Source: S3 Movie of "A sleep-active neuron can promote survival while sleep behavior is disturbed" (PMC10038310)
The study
RIS is a single neuron known to be active during sleep. The authors express leaky ion channels in RIS to lower or raise its activity, then measure behaviour, neuronal activity and survival in first-stage (L1) larvae arrested by starvation.

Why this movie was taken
It is a sample recording from a set comparing strains. This strain, RIS::egl-23gf(strong), carries a mutant potassium channel, egl-23(A383V), in RIS, intended to inactivate it. One larva, starved about 48 h, is in an agarose microchamber (110 x 110 x 10 µm). All neurons express the calcium sensor GCaMP6s (greyscale, brighter when calcium rises). Left: the fluorescence image. Right: plots of neuronal activity (head neurons as one combined signal) and head speed (µm/s) against time (0-3 h); they are absent in the first frame. Images were taken every 10 s for 3 h; 1 s of movie is 1 min. Many file frames are repeats. No scale bar.

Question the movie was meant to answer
How do overall neuronal activity and movement vary over 3 h in this strain, and are they related?

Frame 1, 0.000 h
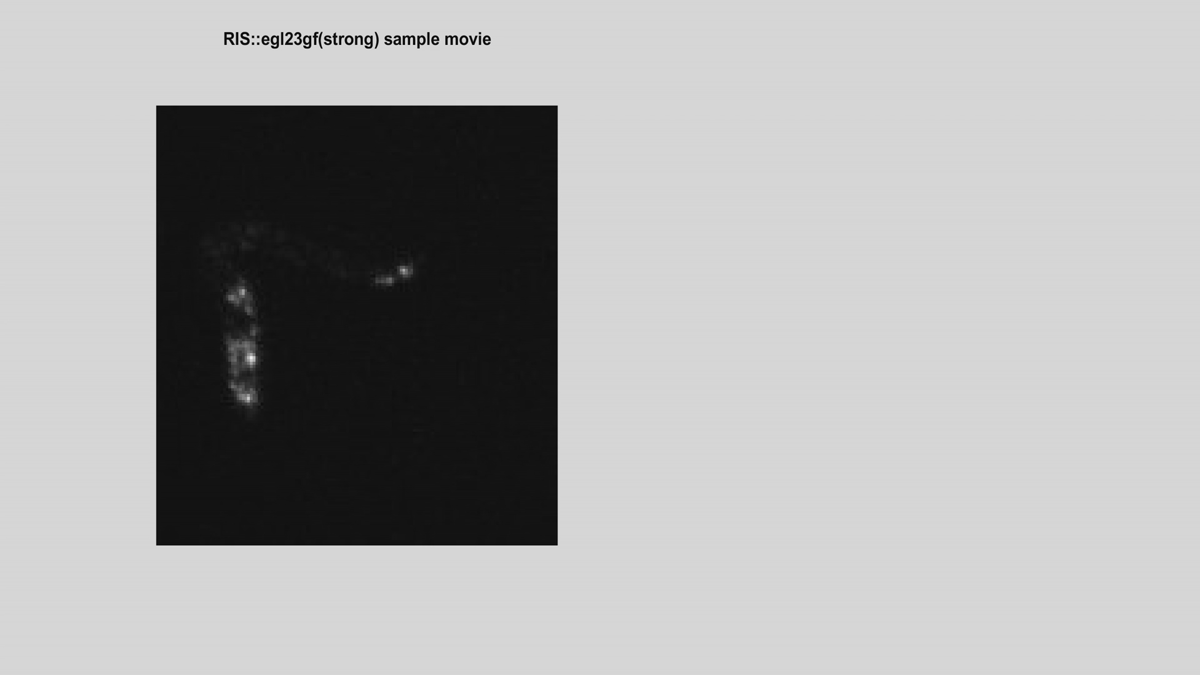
The system is a starved, developmentally arrested L1 larva whose entire nervous system reports calcium through GCaMP6s. The densely labelled end is most likely the head, where the ganglia crowd around the pharynx and nerve ring. The smaller pair of bright spots at the other end fits the tail ganglia, and the faint stretch between them is probably the sparser neurons of the ventral cord and body.

In other work, arrested larvae alternate between wakefulness and sleep. RIS, a single head interneuron, depolarizes during sleep and releases inhibitory transmitters, chiefly FLP-11 neuropeptides, that quiet the wake circuits and stop movement. Here RIS carries EGL-23(A383V), a potassium channel expected to leak K⁺ outward and hold the cell hyperpolarized. If that silences RIS, sleep-like periods, when head-neuron calcium and head speed fall together, should become rare or incomplete. RIS itself cannot be picked out in this pooled signal.

At the start, the larva is bent nearly at a right angle behind the head, with several bright foci in the head ganglia. These foci show calcium-reporter signal, but brightness also depends on expression and cell packing. With no traces plotted yet, one posture cannot tell whether the animal is awake or asleep.

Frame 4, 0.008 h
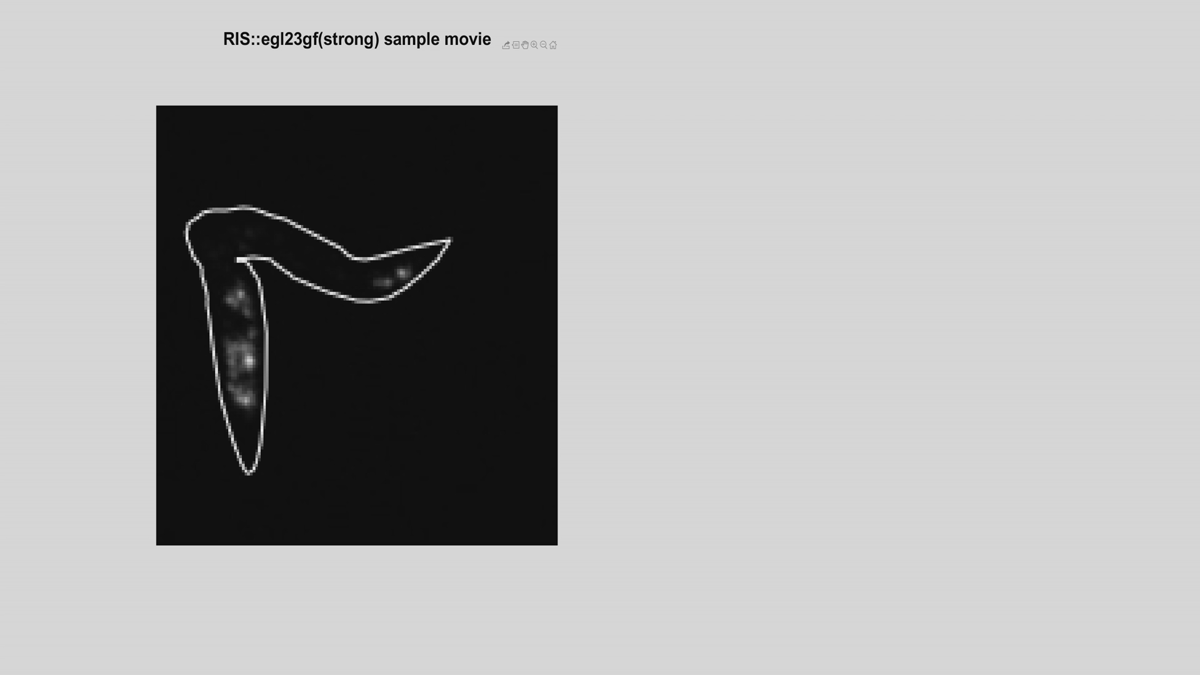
The larva did not visibly change state: head, bend and tail hold the same positions, and the bright foci keep their arrangement in both ganglia. The apparent dimming affects head and tail neurons alike and appears with the added bright outline, so it more likely reflects display rescaling than a fall in calcium. The file may even be showing the same exposure again, so this stillness is not yet evidence of sleep.

The outline does support the anatomy proposed earlier. Ahead of the foremost head cluster the body tapers into a nose with little signal, as expected where mainly thin sensory dendrites run forward from cell bodies nearer the nerve ring. At the other end, the bright pair lies just in front of a pointed tip, consistent with tail ganglia. Whether RIS is effectively silenced remains open until head calcium and speed can be followed together.

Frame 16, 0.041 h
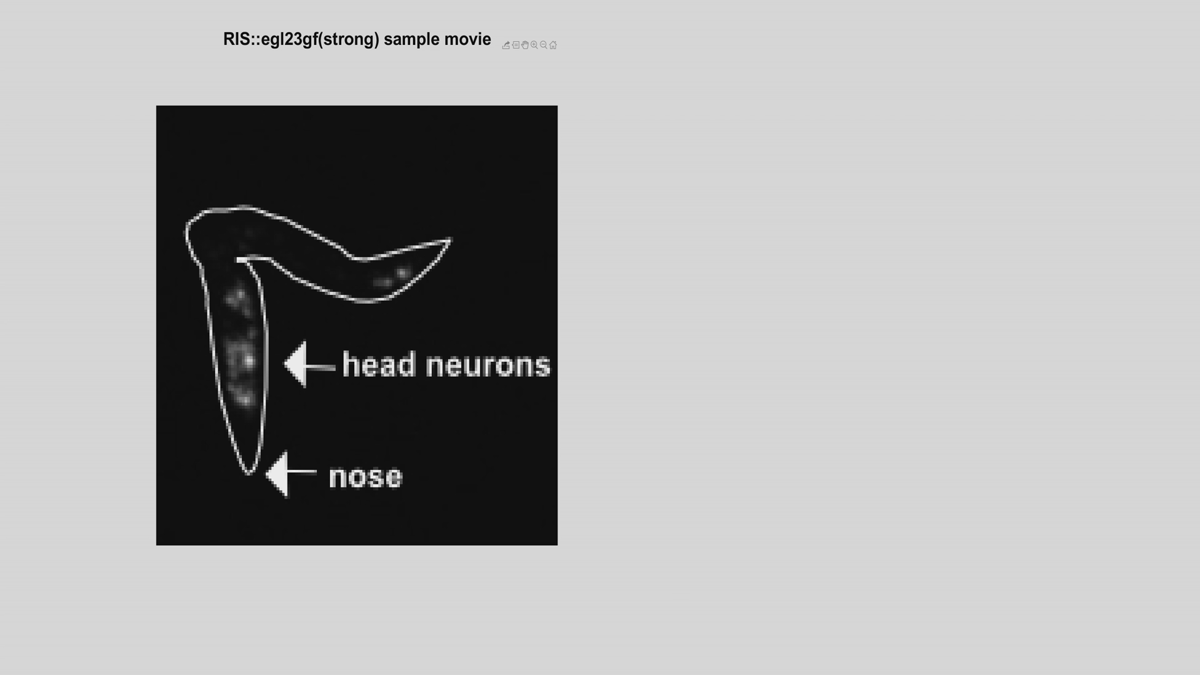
The larva and its nervous system show no change: posture and every calcium-reporter focus in head and tail are the same, even in fine pattern. The authors are probably holding one exposure while they add labels, so this stillness says nothing about sleep or about whether RIS is silenced.

The labels do settle the anatomy that earlier notes inferred: the tapered, nearly signal-free tip is the nose, and the dense foci behind it are the head neurons. Those foci fall into roughly three groups along the head. From known L1 anatomy, the front and middle groups probably belong to the ganglia around the nerve ring, and the rearmost may include the retrovesicular ganglion or pharyngeal neurons. Pooling them mixes sensory neurons, interneurons and motor neurons, so the combined trace will report the general level of head activity, with RIS contributing only one cell among many.

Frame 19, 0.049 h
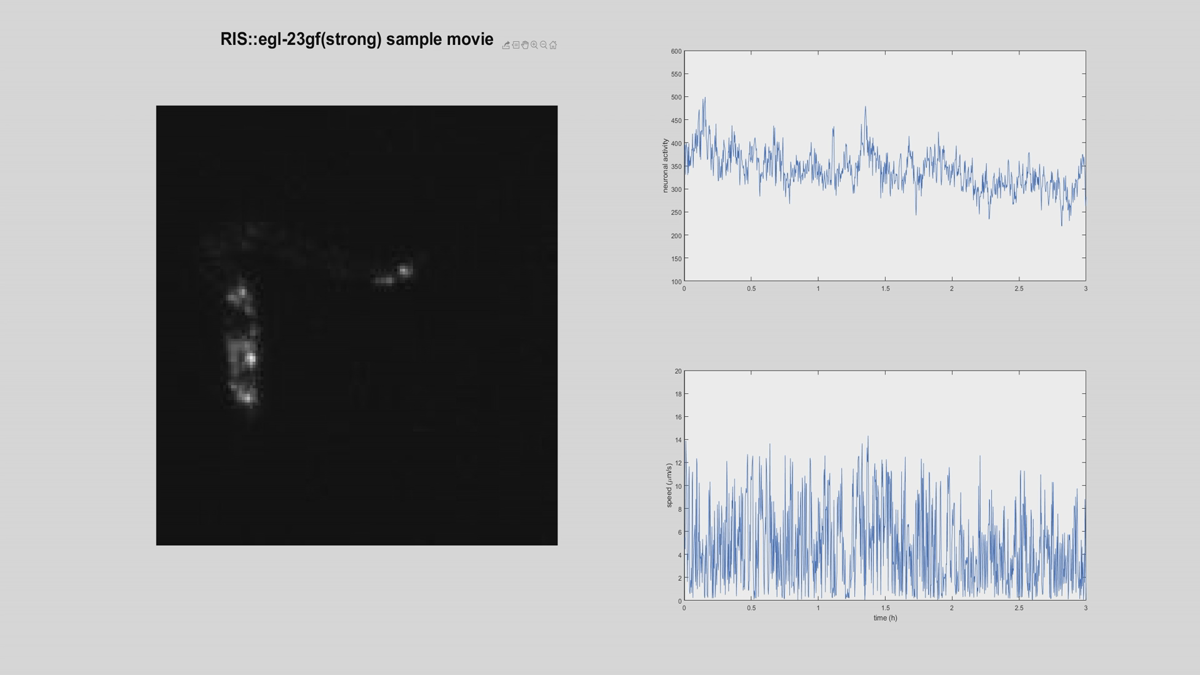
The plotted traces describe a starved larva that stays awake and intermittently active for the whole 3 h: no stretch shows head-neuron calcium and head speed collapsing together. Speed repeatedly leaps to 8-14 µm/s and falls back near zero, with one clear lull of about 2 min near 1.20-1.24 h. In other work, head-neuron activity drops and locomotion stops together when an arrested L1 larva falls asleep [PMC6264389]. Their absence is what a hyperpolarized, poorly releasing RIS would predict, but without a control trace it does not prove silencing.

Calcium and movement are hardly coupled from moment to moment (correlation about 0.04 at half-minute resolution). Averaging over 5 min raises this to about 0.37, but only because both drift down: calcium from about 380 to 310 units and mean speed from about 5 to 4 µm/s. Both peak near 1.35-1.37 h, possibly a shared arousal bout, yet the highest calcium, near 0.15 h, has no matching speed maximum. Fading arousal or GCaMP bleaching could explain the calcium drift.

The larva itself holds the same posture, and its neurons' return to earlier brightness supports display scaling behind the dimming.

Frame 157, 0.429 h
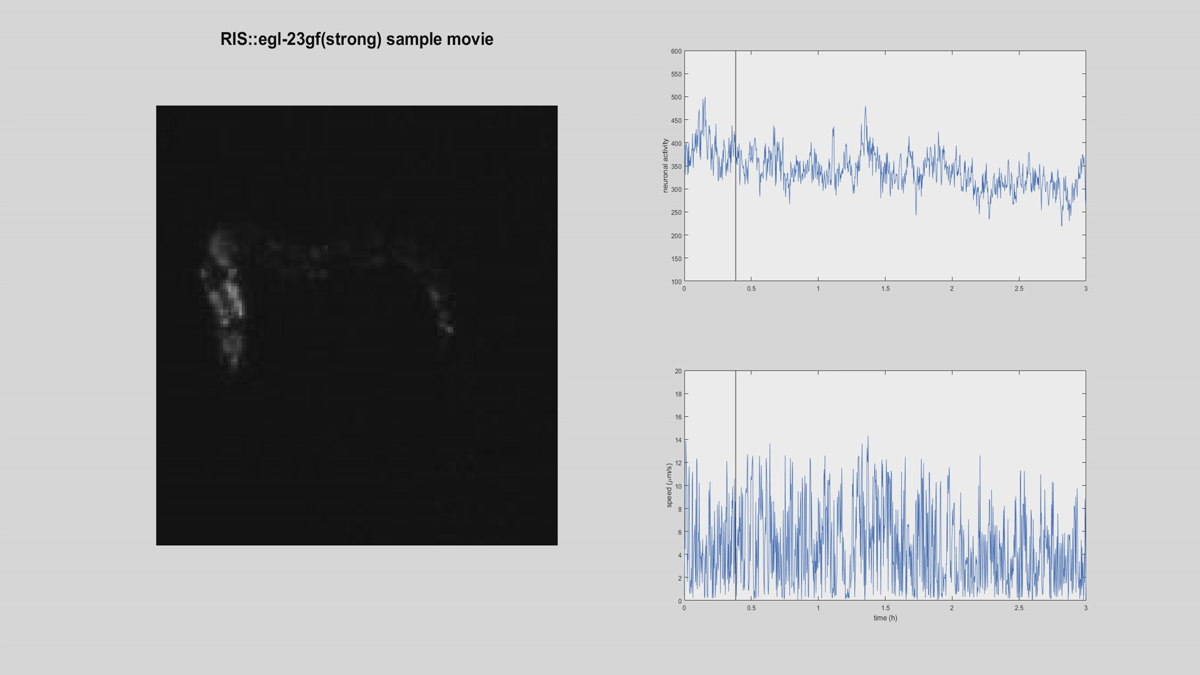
The larva is awake and shuttles along the chamber walls, which fold its body at each corner. Its head rounds the next corner, withdraws past its starting corner and returns several times. The body faces the same way except for a brief hairpin early on, so the larva is alternating forward runs with reversals, not completing laps. In other work, command interneurons switch between A-type motor neurons for backing and B-type for forward crawling.

Its head typically shifts by about 17 µm every 20 s and never stays put for a full minute, so this stretch contains no sleep bout. That fits weakened RIS-driven quieting, or simply starvation-driven searching.

The plots give head calcium peaking near 500 units at 0.15 h, then mostly 350-430, with speed bursts of 8-12 µm/s up to the cursor at about 0.38 h. These values do not follow the larva shown: neither its head displacement nor its head brightness rises with the plotted speed and calcium. The traces may be out of register or come from another larva, so they cannot be paired with its postures.

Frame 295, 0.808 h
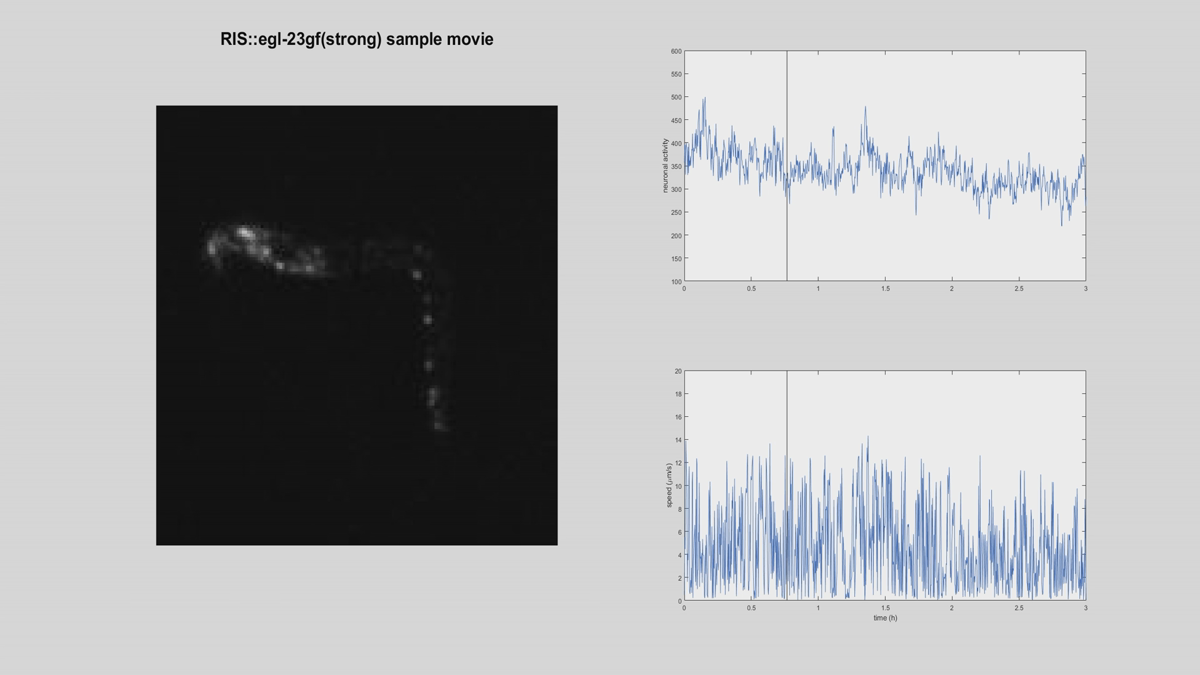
The larva stays awake but becomes more local in its movement. It first shuttles along one wall with its heading unchanged, then gradually backs tail-first until its head has left that wall and its tail reaches the next corner. From about 0.6 h it rocks back and forth there. The graded retracing of one path shows alternating reversals and forward crawling without turns or laps. The head now typically shifts only about 9 µm in 20 s, yet it never stays put for a minute, so this is restrained waking movement, not a sleep bout.

A row of foci, probably ventral cord motor neurons, becomes clearer along the inner side of the body. In newly hatched larvae the cord holds 22 motor neurons of the DA, DB and DD classes [PMC12393719]. Calcium could contribute to the change, but body roll or focus could also reveal them.

The plotted speed gives a different picture: it averages nearly 7 µm/s, peaking near 14, at 0.57-0.64 h, when this larva is among its least mobile. Plotted calcium rises to about 440 near 0.67 h and falls toward 300 by the cursor at 0.77 h. Because the plots do not match the visible animal, this fall cannot be read as its arousal.

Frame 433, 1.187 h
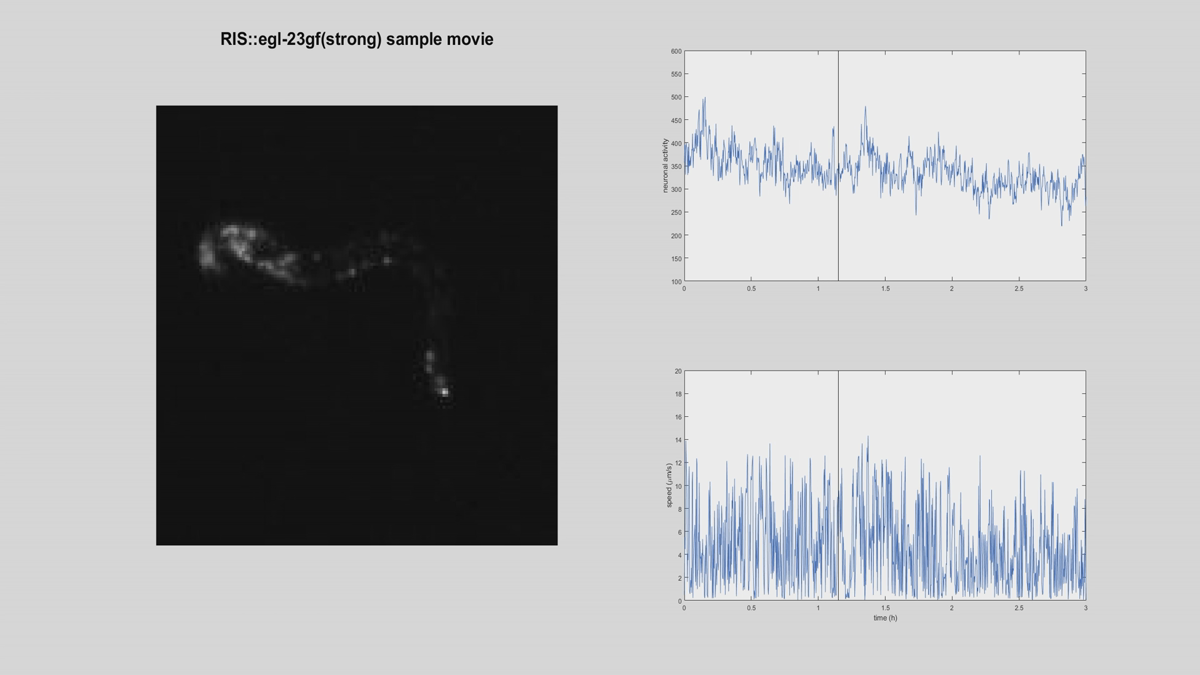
The larva stays awake and now reorients repeatedly as well as shuttling. Its head folds into a hairpin near 0.84 h and soon faces the opposite way along the same wall. It works around that corner for about 11 min, turns back near 1.04 h, turns again near 1.06 h and returns to its first heading near 1.09 h: four changes of heading in all. Some folds follow backing, fitting the known reversal-then-turn sequence, in which head motor neurons such as SMD and RIV drive a deep bend.

Near 1.14 h the larva breaks from shuttling into a long forward run. Within about 40 s its head sweeps along one wall, up the next and across a third, with the body trailing behind, an average of roughly 5 µm/s. Forward laps are therefore part of its repertoire, probably through sustained drive to B-type motor neurons.

Plotted calcium stays mostly near 300-390 units, with a brief spike to about 435 near 1.11 h. The larva is then running straight down a wall, not turning, so the spike is no evidence for turning circuits; the plots still do not track this animal. Continuous movement without sleep is compatible with weakened RIS but not proof of it.

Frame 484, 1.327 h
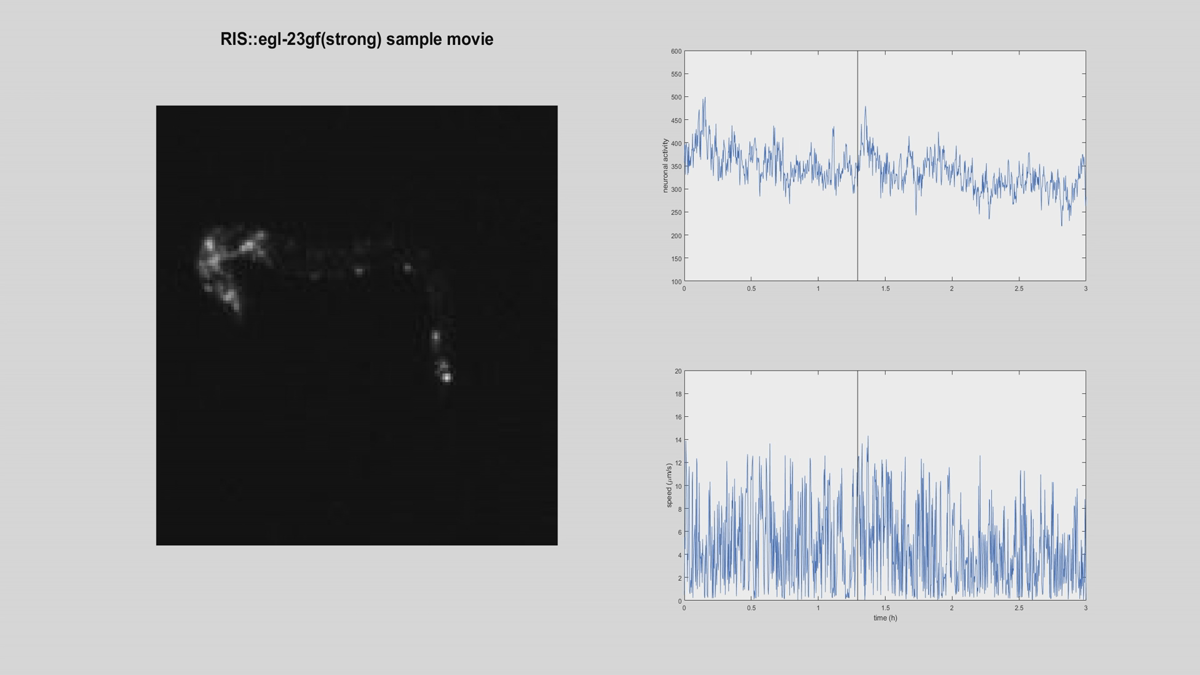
The larva turns around twice in under 2 min, then makes a long forward excursion. Its head swings to face the opposite way near 1.16 h, works briefly at that corner and has turned back by about 1.185 h. It then shuttles at the original corner, rounds it, runs down the wall and rocks in and out of the corner beyond. At the end its head sweeps along the next wall with the nose starting up the one after. Within another 20 s the head lies at the opposite corner with the tail trailing behind. This fits a fast forward run, like the lap in the last note, better than a reversal. Command interneurons are probably switching between forward and backward motor circuits throughout.

The plotted speed falls near zero at 1.20-1.24 h, but this larva does not stop then: it rounds a corner and advances down the wall, shifting by 8-38 µm every 20 s. The plotted lull, with calcium held near 350-400 units, therefore cannot be taken as a waking pause of this animal, nor the dip below 300 near 1.26 h as its change in arousal. The images alone show persistent crawling, as weak RIS quieting would predict.

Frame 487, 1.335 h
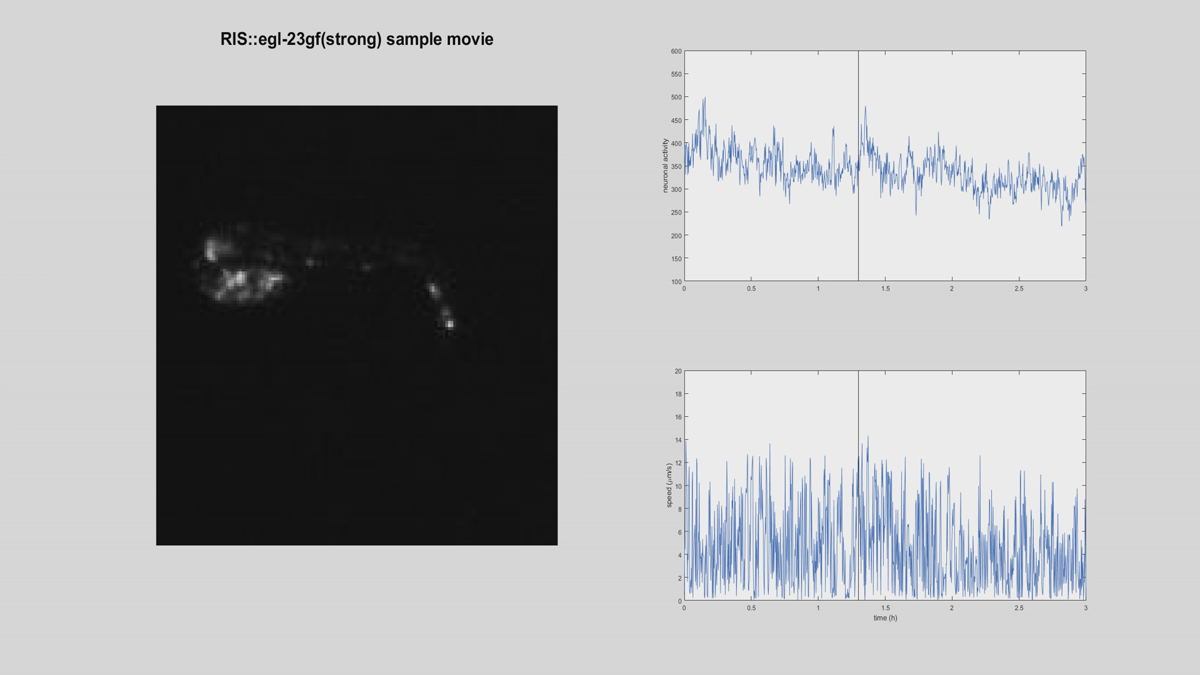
The larva is now caught in a deep turn. Fresh from its long run, it is still pushing forward: the tail ganglia and body foci all advance headward within about 20 s. Meanwhile the front of the head swings away from the wall and folds into a hairpin, so the nose points back along the body. A corner forces roughly a right angle, so the extra bending must come from head and neck muscle.

The fold closes toward the side carrying the probable ventral cord foci, as expected for a ventral omega-like turn, although the corner itself leaves room only on that side. SMD and RIV motor neurons are likely drivers. No reversal is seen just before this fold, so it does not need the reversal-then-turn sequence inferred earlier; contact of the nose with the corner could be enough. Whether the larva completes the turn is not yet visible.

Plotted calcium is climbing toward its peak near 1.35 h, but the plots have not followed this larva's movements so far, so the rise cannot be assigned to the turn. The larva is clearly awake, but one waking turn does not test RIS silencing.

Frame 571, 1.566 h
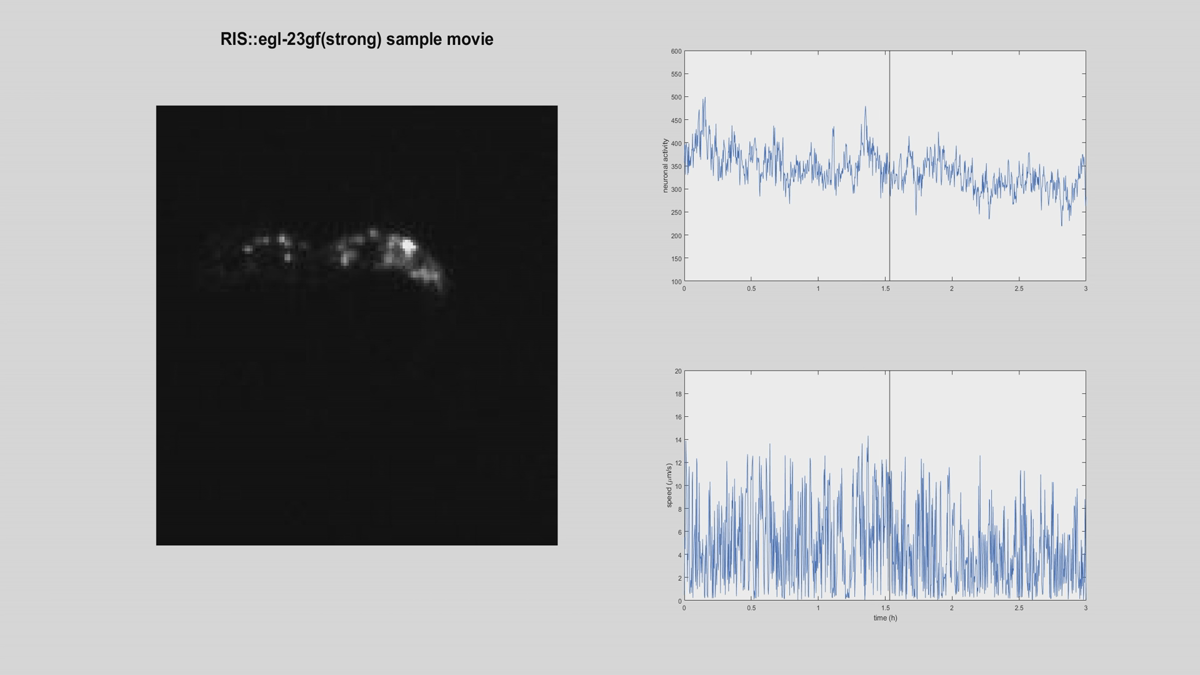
The larva completes the turn it had begun: within about 20 s its head faces the opposite way and runs onto the adjoining wall. It shuttles there as far as the next corner, then withdraws and turns back near 1.41 h, passing through a second fold. It rocks at the original corner for about 5 min and folds there again near 1.50 h, ending up facing away. Counting the first, it changes heading three times. Repeated folding at the same corner suggests that nose contact helps trigger turns, probably through mechanosensory input to reversal circuits. The middle fold seems to close toward the opposite side, so not every fold need be ventral, although body roll is possible.

Plotted head calcium peaks near 480 units at 1.35 h and plotted speed near 14 µm/s at 1.37 h, about 3 min after the turn, when this larva is shuttling along a wall. Both then fall, calcium to roughly 300-350 by the cursor at 1.53 h. The plots remain unrelated to the larva's own displacement and brightness, so a turn-linked arousal peak is not shown. Frequent turning without rest is compatible with weakened RIS, but starvation-driven wakefulness could produce it too.

